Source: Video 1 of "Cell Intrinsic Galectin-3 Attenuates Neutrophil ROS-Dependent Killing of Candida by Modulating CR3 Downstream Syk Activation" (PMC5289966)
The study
The authors ask what the neutrophil's own galectin-3 (gal3), a sugar-binding protein, does when neutrophils meet the fungus Candida albicans. They compare normal and gal3-lacking neutrophils in culture and in infected mice, and also test human neutrophils.

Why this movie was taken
It follows gal3 inside a live neutrophil encountering GFP-expressing Candida yeast (strain OG1), to complement images of fixed cells. Green is the GFP Candida; red is taken to be gal3, as in the paper's related images, but the available text does not say how it was labelled in live cells. The grey background looks like transmitted light (probably DIC). The cell is probably a mouse bone marrow neutrophil with normal gal3; the text does not state this for the movie. Single panel; the printed clock runs from 0.00 to 12.58 min over 26 frames, about 0.5 min apart on average. A scale bar is present, but its label is cut off.

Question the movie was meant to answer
Where is gal3 in the neutrophil relative to the yeast, and does its position change over time?

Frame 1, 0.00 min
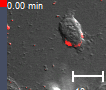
The neutrophil is a short-lived, fast-crawling phagocyte that finds fungi by chemotaxis, grips them through receptors such as the integrin CR3 and Dectin-1, and engulfs them by pushing actin-driven membrane around them. Galectin-3 is a lectin made without a secretion signal. It lies mostly in the cytosol, but can leave by a non-classical route and bind β-galactosides on surface glycoproteins. In other work it also binds β-1,2-mannosides of the Candida wall (PMC10302264) and gathers on damaged phagosomes and vacuoles (PMC5401879). The experiment asks whether the neutrophil's own gal3 moves when the cell meets a yeast.

At the start the neutrophil touches no fungus. No GFP signal is evident, although a bright, out-of-focus body about a cell length away at the edge of the field could be Candida lying outside the fluorescence plane. The cell is elongated, with a granular interior, and its gal3 is already uneven: one large patch and smaller ones line the margin around one end, while the cell body and opposite end show almost none. This edge-hugging pattern suggests a pool at or just beneath the membrane, perhaps swept to the rear as surface glycoproteins such as PSGL-1, CD43 and CD44 are in polarised neutrophils (PMC2671458). A single frame cannot tell front from rear. Scattered gal3-positive specks away from the cell could be shed material or label aggregates, so small spots deserve caution.

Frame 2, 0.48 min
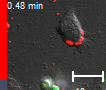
The neutrophil now shares the field with at least two GFP-expressing Candida yeast, a little over one cell length away on the side of its gal3-rich end. They have probably come into focus or settled close to where the bright body lay at 0.00 min. One yeast overlaps a gal3-positive spot, but a speck sat at that place before the GFP was visible, so this is not evidence of new recruitment.

The neutrophil has not advanced; it shifts together with the background specks, which is field drift. Its gal3 stays confined to the same end, but the side patches lengthen into a fuller, still broken arc. Membrane-associated gal3 may be gathering there, though a small focus change could look the same. Whether this end is front or rear remains open, since the cell has yet to crawl.

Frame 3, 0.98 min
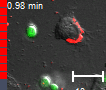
The neutrophil is repolarising: the margin facing a newly arrived yeast pushes out, while gal3 gathers along the opposite side. The GFP-Candida appears within about one cell width of it, with no visible path across the field, so it probably settled from the medium. Beyond the shared drift, the cell has widened, and its lower yeast-facing flank has spread into an angular, gal3-free lobe, probably an actin-driven protrusion. Its narrow upper tip has become less distinct.

Gal3 is no longer confined to one end. Its broken patches now form a nearly continuous band around the lower end and up the far flank, and its summed signal in the cell rises by about two fifths in 30 s. The background specks fade slightly over the same interval, so better detection does not explain the gain. New synthesis is too slow; gal3 is more likely reaching this margin from membrane or cytoplasm outside the imaged plane, perhaps by cortical flow toward the rear. The layout favours gal3 marking the rear, but the cell has not yet crawled. Whether the yeast triggered this is unproven, as the arc was already lengthening before it appeared.

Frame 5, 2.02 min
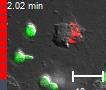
The neutrophil is polarising more strongly: its gal3-free side spreads toward the yeast while gal3 is left in the trailing part. A thick, angular lobe pushes out on the lower, yeast-facing side, and the upper margin draws in against the field drift, leaving fine strands that look like retraction fibres. This strengthens the view that gal3 marks the rear, although the far edge has barely advanced and no yeast is touched.

The gal3 rim first broadens inward, then breaks into a mesh of clusters over the rear third. The membrane carrying it may be folding as the rear contracts, or gal3 may be entering vesicles; a focus change could also turn a rim into a face-on view. Background specks lose signal too, so fading or focus is contributing.

Another Candida settles nearby and shows a germ tube. At roughly 3 µm long, the tube cannot have grown in 30 s, so it probably tipped into view.

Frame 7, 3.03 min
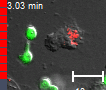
The neutrophil is narrowing a broad front into one leading pseudopod and probably beginning to crawl. The upper part of its yeast-facing side withdraws as the lower part extends into a wedge, which then swells into a ruffled lobe with a slight waist behind it. Beyond the shared drift, this lobe gains about a quarter of a cell length, probably by actin assembly at the front, but still touches no yeast.

Gal3 stays behind and its patch shrinks, with its outer edge drawn inward from the strands at the cell's tail. The inward shift fits rear contraction carrying a membrane or vesicle pool, and strengthens the rear assignment. The loss of signal is less telling, because debris on the substrate blurs at the same time, so focus probably accounts for part of it. A few faint specks appear mid-body, too few to show forward transport, and none reach the lobe.

The germ-tube Candida is loose and comes closer by itself: its body shifts about 2.5 µm toward the neutrophil while the settled upper yeast stays put. Its tube and a smaller projection turn together by about 90°, supporting tipping over growth. The tube now reaches the upper yeast, though apparent contact may be overlap.

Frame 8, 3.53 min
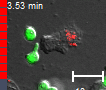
The neutrophil is now crawling toward the germ-tube Candida, shifting its body forward while its tail tip stays nearly anchored. Beyond the drift, its front gains only about a tenth of a cell length, but it broadens into a blunt lobe. The waist fills as a bulge on the lower flank moves forward, leaving a flatter, thinner tail. This fits actin assembly in front and rear contraction pushing cytoplasm forward.

The Candida closes the gap even more, by about 2 µm: it moves toward the neutrophil against the drift while the upper yeast does not, and its tube swings beside the lobe. The tube separates from the upper yeast, so their apparent contact was overlap or weak adhesion. A fine, unseen neutrophil protrusion could be pulling it, but loose tumbling is equally possible. A narrow gap remains, so contact is not established.

Gal3 splits into a main cluster and a smaller lower one, both still in the tail, and its centre edges forward by roughly 0.4 µm, as if carried with the rear cytoplasm. One faint mid-body speck is too little to show forward delivery, and none appears at the facing edge. Close approach alone has therefore not visibly recruited gal3.

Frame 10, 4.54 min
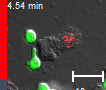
The neutrophil advances about 1 µm, then turns its front toward the body of the germ-tube Candida. Most of the forward gain comes in the first half-minute, when the front fans out and raises a brief ruffle beside the other yeast. The ruffle then sinks as the lobe spreads along the germ-tube cell, suggesting that actin assembly has shifted to that side. The far tail barely moves beyond the drift, so the cell lengthens and still advances slowly.

The Candida first recedes as the front approaches, then rolls back toward it, exposing its side projection. This weakens the earlier idea of steady pulling; a push or flow could tumble it. Its body now lies almost against the neutrophil, but contact is unresolved and no cup surrounds it.

Gal3 moves forward by slightly less than the front and away from the anchored tail tip, probably carried with the rear cytoplasm. The mid-body speck disappears, and none reaches the yeast-facing margin, so gal3 has not yet redistributed toward Candida.

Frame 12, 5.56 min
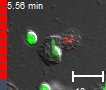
The neutrophil has captured the germ-tube Candida and is drawing it back into its body. Within 30 s the fungus travels from beside the front to over or within the lobe, against the drift, with its tube still pointing the same way. It then moves more slowly toward the waist. This directed move supports active pulling, probably by receptor-linked actin flow, and revives the idea the last note had weakened.

The Candida first looks blurred and dim, then sharpens while membrane folds curve around it. It was probably hauled over the upper surface and then sank into a phagocytic cup, but it could still lie on top. Its lower GFP signal more likely reflects focus than killing or acidification this soon. The front pulls away from the other yeast and rounds up around its catch.

Gal3 stays in the tail, moving only with the drift and breaking into more separate clusters. The gap to Candida shrinks to roughly 2 µm because the fungus moved, not gal3, so capture alone has not visibly recruited it.

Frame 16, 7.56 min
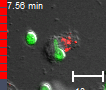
The neutrophil folds its front around the captured Candida, then draws the fungus back against its gal3-rich rear. The far front edge withdraws about 2.5 µm as a membrane veil rises on the lower flank and curls beside the yeast body. This looks like actin being shifted from crawling into a phagocytic cup. The veil then disappears as separate membrane, and within 30 s the yeast body swings more than 1 µm toward that flank while the tube moves less. The fungus now sits at the cell's margin, where its edge stands out as brightly as that of the free yeast. The cup may have tightened around it, or it may have slipped partly free, so complete engulfment remains unproven.

Candida's GFP recovers in the same step, supporting focus rather than killing as the cause of its earlier dimness.

Gal3 now lies against the yeast body for the first time, because the yeast moved; the centre of the gal3 pool stays put. The gal3 clusters enlarge and brighten, but not specially at the contact: as the yeast arrives at 7.06 min, the gain is greatest along the tail's upper margin, and debris on the substrate sharpens too. Focus probably explains much of it. Gal3 neither rings the yeast nor follows its tube, so local recruitment is not supported here.

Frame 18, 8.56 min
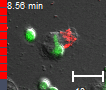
The neutrophil is probably wrapping its captured Candida more fully, then spreading forward again while holding it. A rounded lobe first swells past the yeast body on its exposed flank, enclosing it within the cell outline. By the end this lobe has thinned and receded beside the yeast, and the front has fanned into a low, ridged sheet reaching roughly 1 µm beyond its earlier edge. Actin assembly may be returning from the cup to spreading. The fungus moves almost only with the drift, so it is held firmly; this favours wrapping over slipping free, but a sealed phagosome is not shown.

Gal3 now fills much of the tail, its separate clusters joining into a mesh that reaches both flanks and links to the patch still abutting the yeast. The centre of the pool does not move toward the fungus. Most of the gain lies away from it, along the upper margin and rear, and debris on the substrate sharpens at the same time, so focus probably explains much of the brightening. Local recruitment remains unsupported: no gal3 ring forms around the yeast or its tube.

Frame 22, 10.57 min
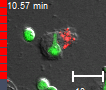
The neutrophil now appears to have internalised its captured Candida, turning from spreading to enclosing it. Its front first thrusts out an angular sheet with a ruffle toward the neighbouring yeast, then loses these corners within 30 s and becomes a smooth dome. A rim of cell then appears on the yeast's exposed flank, and the fungus shifts inward, its body moving about 0.6 µm beyond the drift while the tube tip stays near the upper margin. Over the last minute the bright relief along the yeast's edge fades by roughly a third, while the free yeast keeps its full relief in the same images. That is what is expected when cytoplasm replaces medium around the wall, so the cup has probably closed around most of the fungus. Focus could contribute, and a sealed phagosome is still unproven.

Gal3 remains in the tail, moving only with the drift and becoming slightly patchier. Its lower cluster loses contact with the yeast over the last minute, leaving a gap of roughly 0.6 µm, because the fungus moved inward. The earlier contact was probably proximity rather than stable recruitment. A faint speck near the tube base could be a first small delivery, but it is too weak to count. Candida's GFP stays bright, giving no sign of killing.

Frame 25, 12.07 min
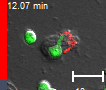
The neutrophil is compacting around its catch and turning it, bringing the germ tube to its gal3-rich rear. Relative to the drift, the tube tip swings about 1.5 µm rearward as the fungus rotates by about 20°, while the yeast body hardly moves. The front dome shrinks, mainly as its lower margin draws in, so cortical contraction probably levers the fungus round. The yeast's edge stays at the low relief of the surrounding cytoplasm while the free yeast remains in bright relief, so the fungus is probably still enclosed.

Gal3 now meets the tube tip, with slight overlap from 11.57 min. Its forward arm moved only with the drift, so the fungus again closed the gap; recruitment is not required. Meanwhile gal3 clears from the middle of the tail, the part facing the fungus, losing more than half its signal there, while the signal along the rear edge nearly doubles. Substrate sharpness hardly changes, so this is probably a real shift outward within the tail, perhaps as the turning fungus displaces cytoplasm or as a membrane pool moves to the edges.

A small speck beside the tube base persists and roughly follows the swinging tube, so a minor gal3 deposit on the fungus or its enclosing membrane is plausible. No ring forms, and Candida's GFP stays bright.

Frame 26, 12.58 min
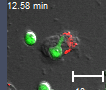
The neutrophil has nearly stopped turning its catch and now mainly holds it. Yeast body and germ tube move almost entirely with the field drift, and the front draws in only slightly, so cortical contraction may be easing. The captured yeast now shows as a faint ring within the cell outline, while the free yeast still stands out in bright relief. This contrast favours internalisation, although it cannot show whether the phagosome has sealed.

Gal3 remains a curved, patchy band in the tail, still sparse in the middle. Its end near the tube tip recedes slightly, leaving little or no overlap, while the lower cluster stays just under 1 µm from the yeast body. The speck beside the tube base is now barely detectable, weakening the case for a deposit there.

Over this movie, gal3 reorganised within the neutrophil's rear, and Candida was brought toward it. Sustained recruitment around the fungus is not shown, although later or fainter delivery remains possible. Candida's persistent GFP gives no sign of killing.

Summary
The neutrophil captures a Candida by polarising, pushing an actin-driven front toward it and hauling it back into the cell body. Actin, receptors and membrane were not labelled, so these mechanisms are inferred; distances assume a 10 µm scale bar, as its partly cut label suggests. Gal3 first lined one end (0.00 min), then the margin opposite the yeast (0.98 min). It became a clustered patch in the rear as a gal3-free front formed (2.02 min). The cell crawled slowly with a nearly fixed tail and turned toward a germ-tube Candida (3.03–4.54 min), which was loose and itself drifted about 6 µm closer between 1.49 and 4.54 min. At 5.04 min the neutrophil had seized that fungus, moving it about 5 µm in 30 s, and then drew it rearward against the field drift. By 7.06 min the yeast body abutted gal3. The front spread again (8.56 min), then rounded into a dome (10.57 min). As it did, the captured yeast lost the bright relief that the free yeast kept, which suggests that cytoplasm now surrounded it. The neutrophil then turned its catch by about 20° until the germ tube reached the gal3 zone (11.57–12.07 min). At 12.58 min it held the fungus, still GFP-positive. Engulfment is likely, probably by 10.57 min, but a sealed phagosome is not shown.

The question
The movie answers this partly. Gal3 changes position within the rear: it goes from patches along one end (0.00 min) to a rear cluster (2.02, 4.54 min), a broad mesh (8.56 min) and a curved band facing the captured fungus (12.58 min). Its centre advances about 2.4 µm with the crawling cell between 1.49 and 4.54 min, before capture. After that it stays within about 0.5 µm of one place, so it does not move toward the captured fungus. It is essentially absent from the leading front. Contact with the yeast body (7.06–10.07 min) and slight overlap with the tube tip (11.57–12.07 min) arose mainly because the fungus was brought to gal3, and neither lasted. The early gathering at the margin (0.48–1.49 min) is probably real, as background specks did not brighten with it. The later fall and rise in gal3 brightness (2.02–8.56 min) tracks the sharpness of debris on the substrate, so it is probably largely focus. From 10.57 to 12.07 min gal3 thins in the mid-tail facing the fungus and gains along the rear edge. No gal3 ring forms. With one cell, one focal plane and unknown labelling, surface, cytosolic and vesicular gal3 cannot be separated.

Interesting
First, gal3 became polarised before capture, which could mean it joins the uropod, the contractile rear of a crawling leukocyte, as PSGL-1, CD43 and CD44 do in neutrophils (PMC2671458). I am fairly confident of the rear position, but not of the mechanism. Co-imaging with CD44 or myosin II, inhibiting ROCK, and washing off surface gal3 with lactose would test it.

Second, the neutrophil carries Candida toward its gal3-rich rear and turns the tube to meet it, yet gal3 then clears from the nearby mid-tail. Retrograde actin flow could deliver cargo to a gal3-bearing compartment, or the turning fungus could simply push the pool aside. The transport is clear, but its purpose is a guess, as cell geometry alone could produce it. Actin and membrane reporters in 3D, with inert beads as cargo, would help.

Third, the neutrophil raised a ruffle near a round yeast but captured the germ-tube cell. Shape, exposed wall sugars or chance contact could decide this. So could adhesion: the round yeast never moved relative to the substrate once it had settled, whereas the germ-tube cell was loose and drifted in. Confidence is low, from one encounter. Many-cell choice assays with yeast-locked and filamentous strains, tethered or free, with and without Dectin-1 or CR3 blockade, would test preference.

